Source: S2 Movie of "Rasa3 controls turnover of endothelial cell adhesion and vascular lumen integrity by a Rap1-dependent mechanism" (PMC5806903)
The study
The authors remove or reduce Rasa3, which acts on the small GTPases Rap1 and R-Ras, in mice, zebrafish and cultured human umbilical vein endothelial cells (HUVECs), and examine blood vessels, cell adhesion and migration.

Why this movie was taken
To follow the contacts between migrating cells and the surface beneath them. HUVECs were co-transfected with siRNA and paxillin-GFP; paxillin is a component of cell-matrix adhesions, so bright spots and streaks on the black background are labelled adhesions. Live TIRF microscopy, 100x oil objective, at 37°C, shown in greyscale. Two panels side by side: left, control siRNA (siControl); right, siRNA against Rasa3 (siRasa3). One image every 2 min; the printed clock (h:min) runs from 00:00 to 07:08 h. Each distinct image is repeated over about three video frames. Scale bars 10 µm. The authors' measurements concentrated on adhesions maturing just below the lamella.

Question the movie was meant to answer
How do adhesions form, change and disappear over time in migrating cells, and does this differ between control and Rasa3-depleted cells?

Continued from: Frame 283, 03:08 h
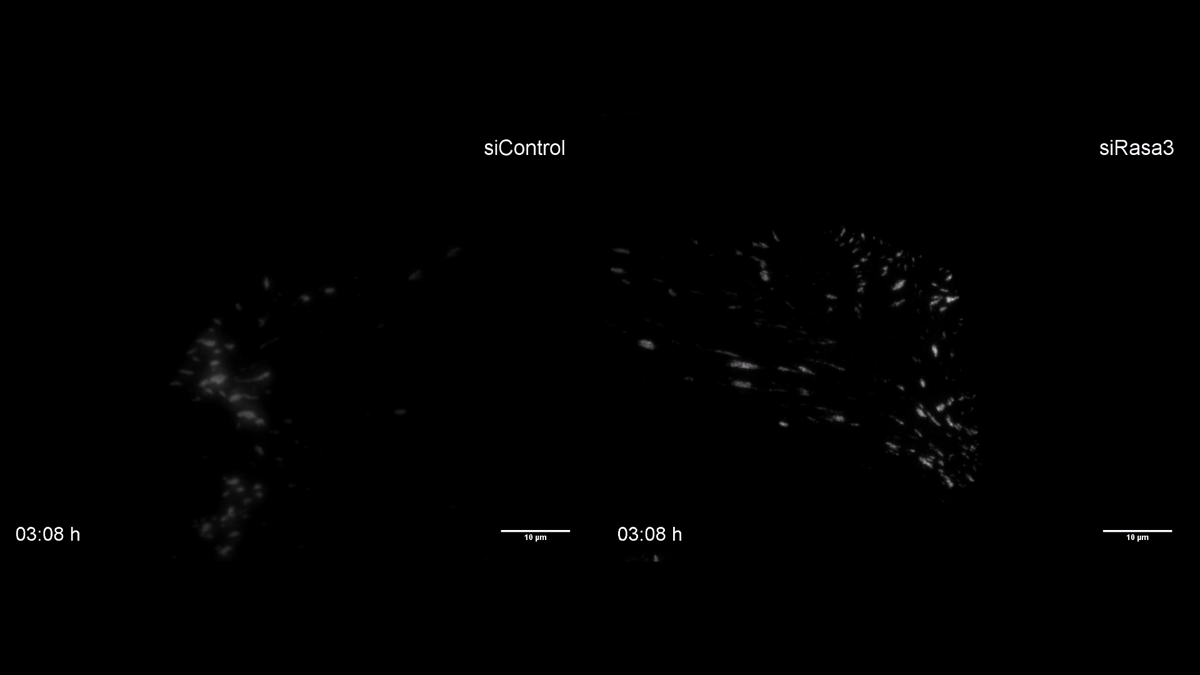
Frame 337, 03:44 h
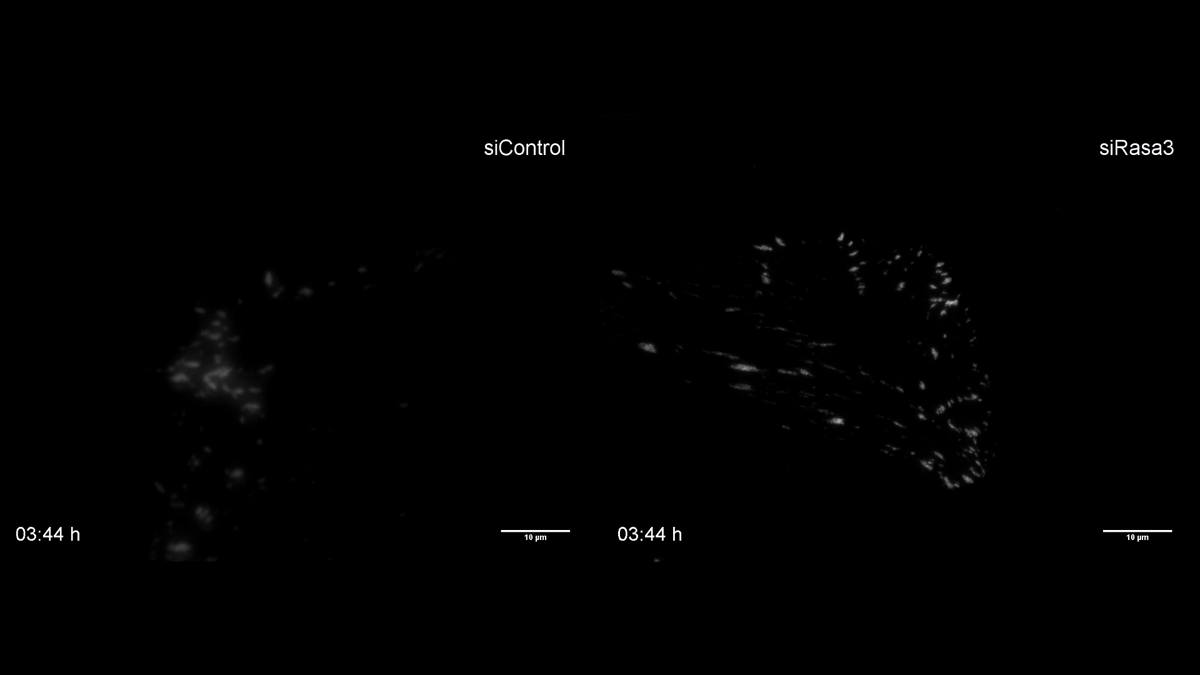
Both cells are re-siting their grip rather than only adding to it. The control cell breaks up its compact lower flank group: many contacts fade, leaving a few clusters, while from about 03:20 h new contacts appear several micrometres further out and begin refilling the bare stretch below the main patch. That suggests renewed protrusion there. Within the patch, an outer-corner contact grows into a plaque as the inner streak shrinks. On the far flank, the remaining pair of plaques fades almost completely by 03:38 h and the contact beyond it breaks into faint fragments, some lying inward, consistent with edge retraction.

The Rasa3-depleted cell clears many contacts inside both corners while those along the upper margin thicken, so fewer, stronger contacts outline the edge. It gives up larger grip too: a lower-side plaque present since the start collapses between about 03:12 and 03:24 h, and one behind the upper corner is gone by 03:18 h. At the lower corner, contacts settle by 03:32 h into an arc around a nearly adhesion-free area about 4 µm wide, and the edge gains 1–2 µm. This could be a local gap or a rosette-like arrangement; paxillin alone cannot tell. The brightest rear plaque and central streak persist.

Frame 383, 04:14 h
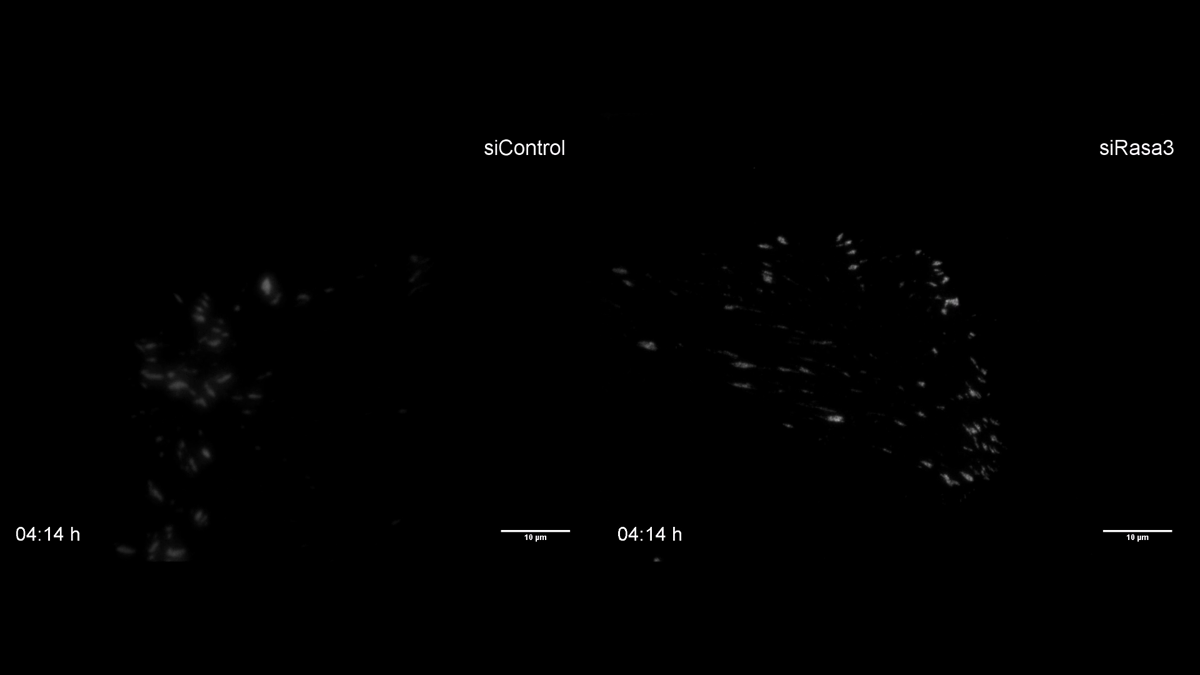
The control cell is renewing its protrusion and handing its grip to it. From about 03:54 h, paxillin contacts form beyond the outer side of the main patch. They lengthen into streaks, carrying the adherent edge roughly 4 µm outward, while central and inner streaks thin. Below the patch, contacts refilling the bare stretch brighten as a plaque just inside them dissolves by about 04:00 h. A plaque on the upper flank instead enlarges, probably recruiting paxillin under tension. On the far flank, new contacts form by about 03:56 h beside the site of the lost pair, so the cell re-anchors there.

The Rasa3-depleted cell gains only about 1 µm at its lower corner. The arc breaks up there from about 04:00 h, and outward-pointing streaks occupy the gap, which favours a temporary opening over a stable rosette. The upper margin contacts barely shift and one upper corner plaque grows. The long central streak finally shrinks while two bright plaques, one at the rear and another on the lower side, stay fixed: old adhesions can be dismantled, but selectively and late.

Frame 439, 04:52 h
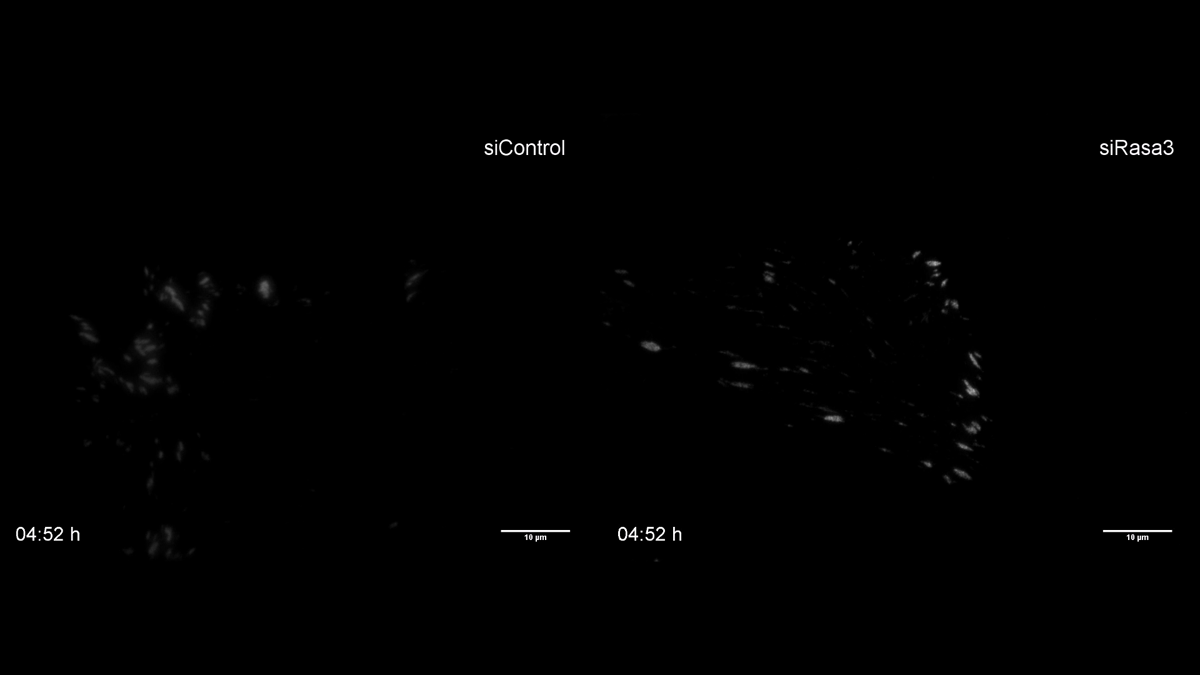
The control cell makes its fastest advance so far, passing its grip to a newly protruded region. An outer contact lengthens into a long streak by about 04:26 h and thickens, probably under actomyosin tension. From 04:32 h, contacts form well beyond the main patch and mature into streaks, placing the adherent edge roughly 9 µm further out by 04:52 h. Inner streaks meanwhile fade stepwise to almost nothing and the group below dwindles, coupling assembly ahead to disassembly behind. The bright upper flank plaque persists, and the far flank contacts strengthen into streaks, so that trailing flank stays attached.

The Rasa3-depleted cell stalls and perhaps withdraws about 1 µm at its lower corner. Many small contacts there and along the upper margin disappear, while survivors along the front consolidate into fewer, larger streaks. The rear and lower side plaques stay fixed, and a central one enlarges. Small-contact turnover thus continues around a long-held grip, consistent with slow integrin deactivation, though one cell cannot show that this grip causes the stall.

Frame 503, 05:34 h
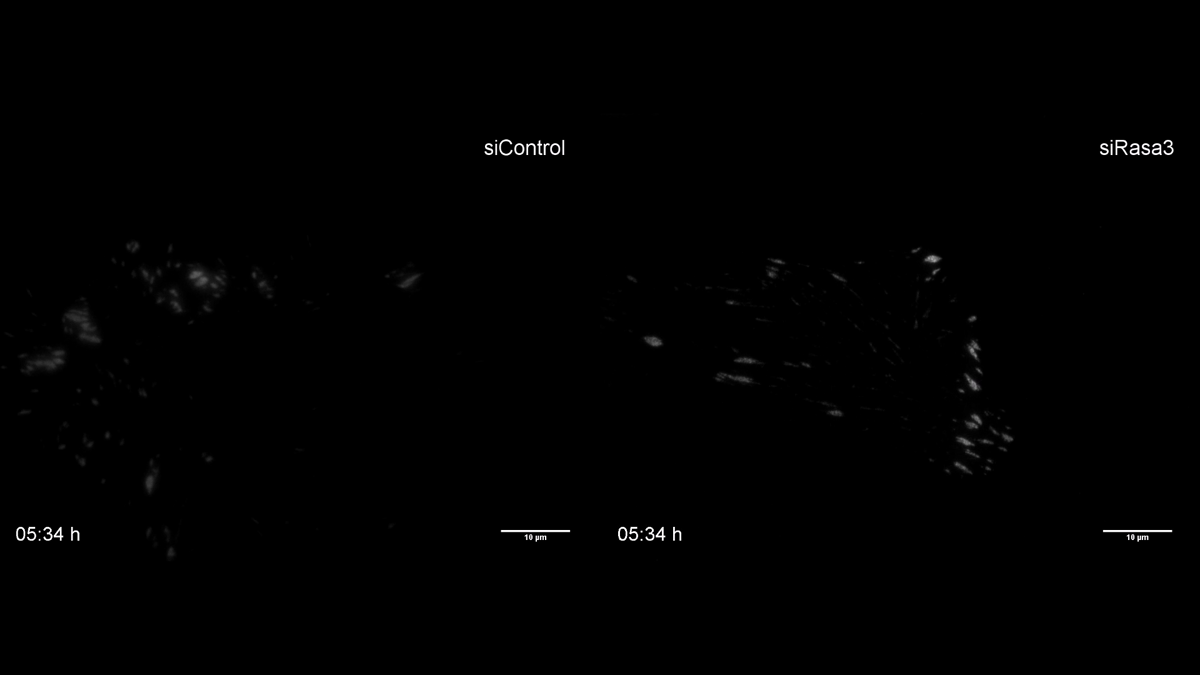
Both cells are protruding, but the control cell exchanges more of its older grip. Faint paxillin contacts appear beyond its outer edge by 05:06 h and merge into a dense bundle of streaks by 05:28 h, carrying adhesion roughly 9–10 µm outward, almost to the limit of the field, while the streak group beside them thickens, probably under actomyosin tension. Over the same period the inner cluster dissolves stepwise to a few specks. Its long-lived upper flank plaque breaks into small contacts from about 05:12 h as its neighbour brightens, so bleaching alone cannot explain the loss. The far flank contact strengthens, so that trailing flank stays attached.

The Rasa3-depleted cell ends its stall: contacts form about 3–4 µm beyond the lower corner between 04:58 and 05:06 h, then mature with little further advance. Contacts between the corners' strongholds are lost near the upper corner. The lower side plaque finally shrinks and one central plaque thins as its partner lengthens, but the rear plaque stays fixed. Protrusion thus resumed with that rear grip intact, so its retention alone does not explain the stall.

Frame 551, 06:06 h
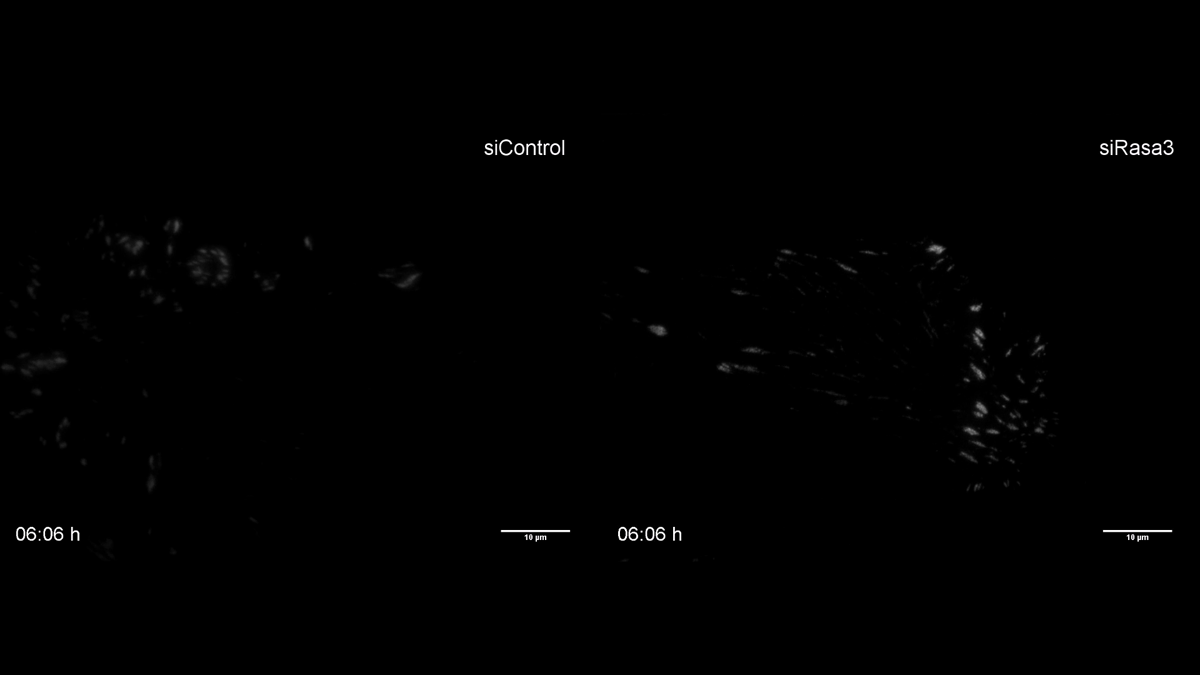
The Rasa3-depleted cell is making a large advance without giving up its old front. Small paxillin contacts appear beyond the lower corner from about 05:44 h, spread up alongside the middle of the front by 05:56 h, and several grow into short streaks, carrying adhesion roughly 6 µm outward. The row of large contacts behind them stays bright, as does the rear plaque, whose slight shift matches the whole field's drift. Dismantling continues elsewhere: the remnant of the lower side plaque fades to faint specks.

The control cell's contacts reach the edge of the field, so its true front may lie out of view, but within it grip is traded faster. One of its two recent outer bundles dissolves from about 05:50 h and nearly vanishes by 06:06 h, some 85 min after its first contact formed, while contacts form just outside it; the other only dims. On the upper flank, small contacts form about 3 µm beyond the margin, and two central plaques fade as small contacts form around them, leaving a ring about 6 µm wide. This may be outward renewal or a rosette; actin would be needed to decide. So far, one control bundle is released soon after new contacts form ahead of it, while the depleted cell's row is still retained behind its own.

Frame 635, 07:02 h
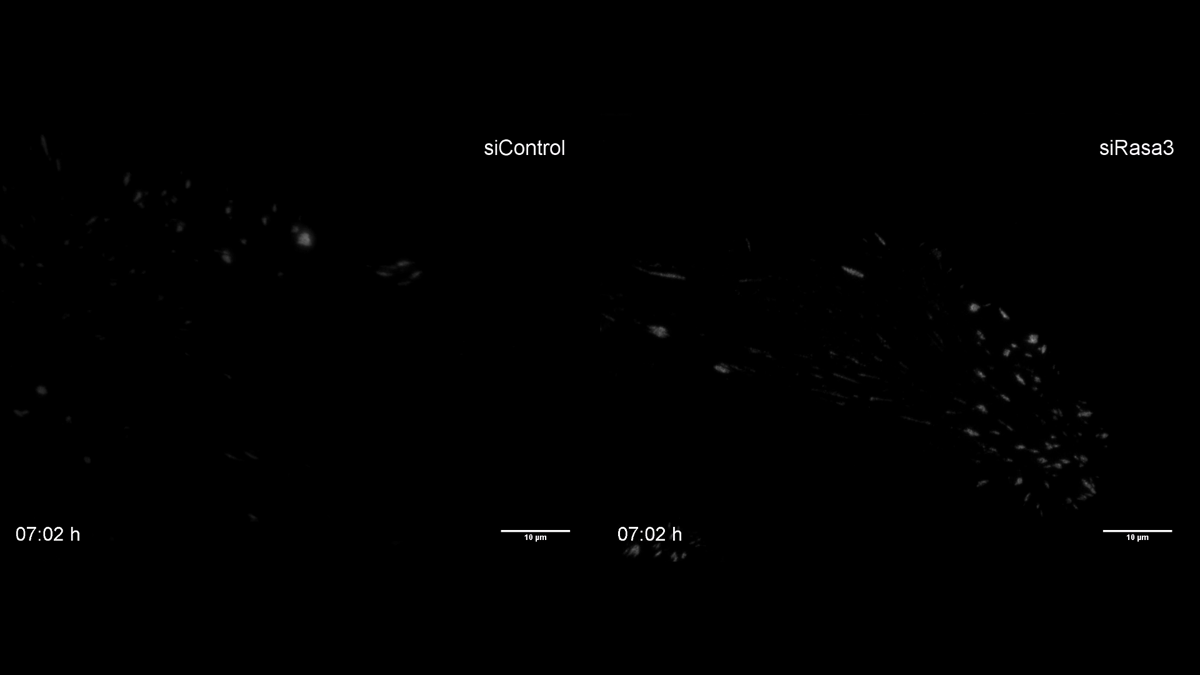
The Rasa3-depleted cell is passing its grip to a new front and, after a delay, dismantling the old one. Between about 06:24 and 06:32 h, paxillin contacts appear beyond the lower corner and then fan out, carrying adhesion roughly 7 µm forward by 07:02 h. The previous front row dims from about 06:10 h and has lost about half its signal by 07:00 h, some members shrinking to faint remnants, and the upper corner plaque nearly dissolves. Contacts beside the row enlarge meanwhile, so bleaching alone cannot explain this. Retention of that row, stressed in my last note, was therefore a delay of about 25 min after new contacts formed ahead of it. The rear plaque still holds, as a streak near it lengthens.

The control cell, its front partly out of view, now protrudes along its upper flank: small paxillin contacts form progressively beyond the margin and carry it roughly 7–8 µm outward by 07:02 h. Behind them, its remaining outer bundle breaks up by 06:24 h, and the flank ring opens into an arc by about 06:24 h and shrinks to a single plaque by 06:48 h. That fits outward renewal of adhesion better than a stable rosette. One spot toward the trailing side enlarges into a plaque from about 06:12 h, perhaps under redirected tension, so bleaching cannot explain all the losses. The far flank contact persists as several streaks, so that flank stays attached.

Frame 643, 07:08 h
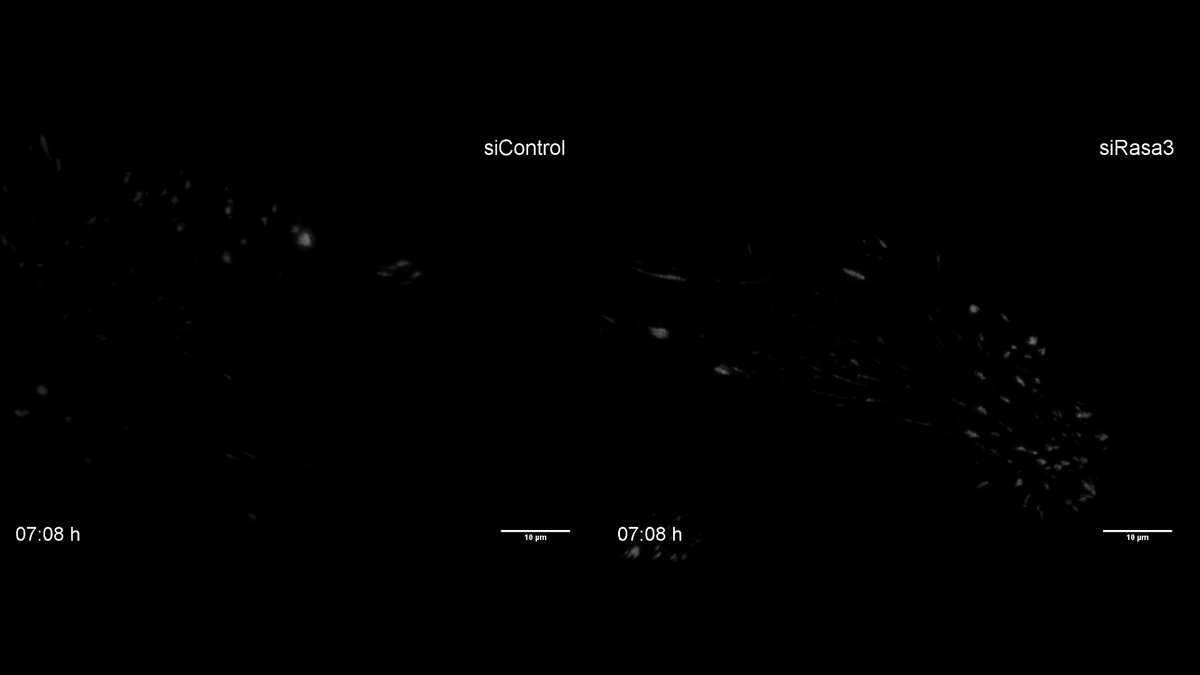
The Rasa3-depleted cell is still thinning its older grip one contact at a time. Near the upper corner, one slender paxillin contact shrinks and dims steadily over these 6 min, and another just inside it thins, while the compact plaques beside them keep their size and place. Such a local loss is more likely paxillin leaving individual adhesions than bleaching or defocus, which would dim the neighbours as well. The new front array neither advances nor clearly matures, and the rear plaque still holds.

The control cell barely changes in the part still in view: its bright trailing-side plaque and far flank contacts persist, so that flank has not been released.

Over the whole movie, the Rasa3-depleted cell assembled and matured adhesions readily but often dismantled the larger ones late and selectively. This fits slower integrin deactivation through excess Rap1 or R-Ras activity, though neither was imaged, and one cell per condition cannot establish the difference.

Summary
Endothelial cells migrate by linking integrins to actin at the front, loading those contacts with tension, then dismantling them. Rasa3 normally switches off Rap1 and R-Ras, which promote integrin activation. At 00:00 h the control cell held mainly broad paxillin plaques and the Rasa3-depleted cell about twice as many, finer contacts.

The control cell passed its grip forward repeatedly. New contacts matured ahead while inner ones faded (00:44–01:04 h), with the largest advances at 04:14–05:34 h and stepwise loss behind. By about 05:36 h its adherent front had moved roughly 42 µm and reached the edge of the field; later it also protruded along its upper flank, and its young outer bundles dissolved by about 06:24 h. The far flank plaques present at the start were gone by about 03:40 h, but contacts that replaced them from about 03:56 h held to the end.

The depleted cell also built and matured contacts readily, but stalled from about 03:50 to 04:58 h and then advanced in steps. Its adherent front had moved roughly 18 µm by 05:36 h and 30 µm by the end. Many large plaques stayed fixed for long periods and were lost late and selectively. The front row still bright at 06:06 h began to dim from about 06:10 h, some 25 min after new contacts formed ahead of it, and a rear plaque remained at 07:08 h.

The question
The movie answers this partly. Both cells form small contacts at the edge, enlarge some and dissolve others, so Rasa3 depletion does not block assembly, maturation or disassembly. The clearest difference is retention of larger adhesions. Of contacts of at least 1.5 µm², about half or more in the control were lost within an hour, against roughly a sixth to a third in the depleted cell, depending on the criterion; small contacts differed less (about 60% against 40%). From 02:44 to 04:52 h the control kept about 1 of 20 large contacts and the depleted cell 14 of 33; from 04:52 to 07:08 h, about 1 of 16 and 5 of 13.

Slower integrin deactivation would explain this. In breast cancer cells, Rasa3 recruited to focal adhesions inactivates R-Ras and speeds their turnover (PMC8948670). Stronger integrin activation need not always lengthen lifetimes, however: prolonged RIAM–talin engagement raised activation yet shortened adhesion lifetime (PMC12871151). Rap1, R-Ras and integrin activity were not imaged here. One cell per condition, the control's softer focus and dimming, its exit from the field and its own long-lived flank contacts prevent a firm conclusion; lifetimes from many cells are needed.

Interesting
1. The depleted cell's late protrusions began near 04:58, 05:42 and 06:24 h, about 40–45 min apart, with smaller steps within them. This could reflect cycles of Rac-driven protrusion and Rho-driven contraction. Confidence is low, from three events. Edge kymographs with Rac1 and RhoA biosensors in many cells of both conditions would test it.

2. The depleted cell's rear plaque was about 1.5 µm² at 00:40 h, grew to about 3 µm² by 02:40 h and then persisted over four hours, so it was strengthened there rather than merely left over. The cell extends beyond the field behind it, so it need not mark the cell's true rear. Tension from the advancing front could stabilise it. The persistence is clear; the cause is a guess. Laser-cutting attached stress fibres, paxillin FRAP and active-integrin staining would help.

3. Both cells briefly arranged contacts around an adhesion-poor area (depleted 03:32–04:00 h, control about 06:00–06:20 h). Endothelial cells can form podosome rosettes (PMC5765046), but these may be passing gaps, probably unrelated to Rasa3. I favour gaps, weakly: outward-pointing streaks filled the first, and the second opened into an arc and then shrank to one plaque as contacts formed outside it. Imaging F-actin and cortactin on fluorescent gelatin would distinguish them.

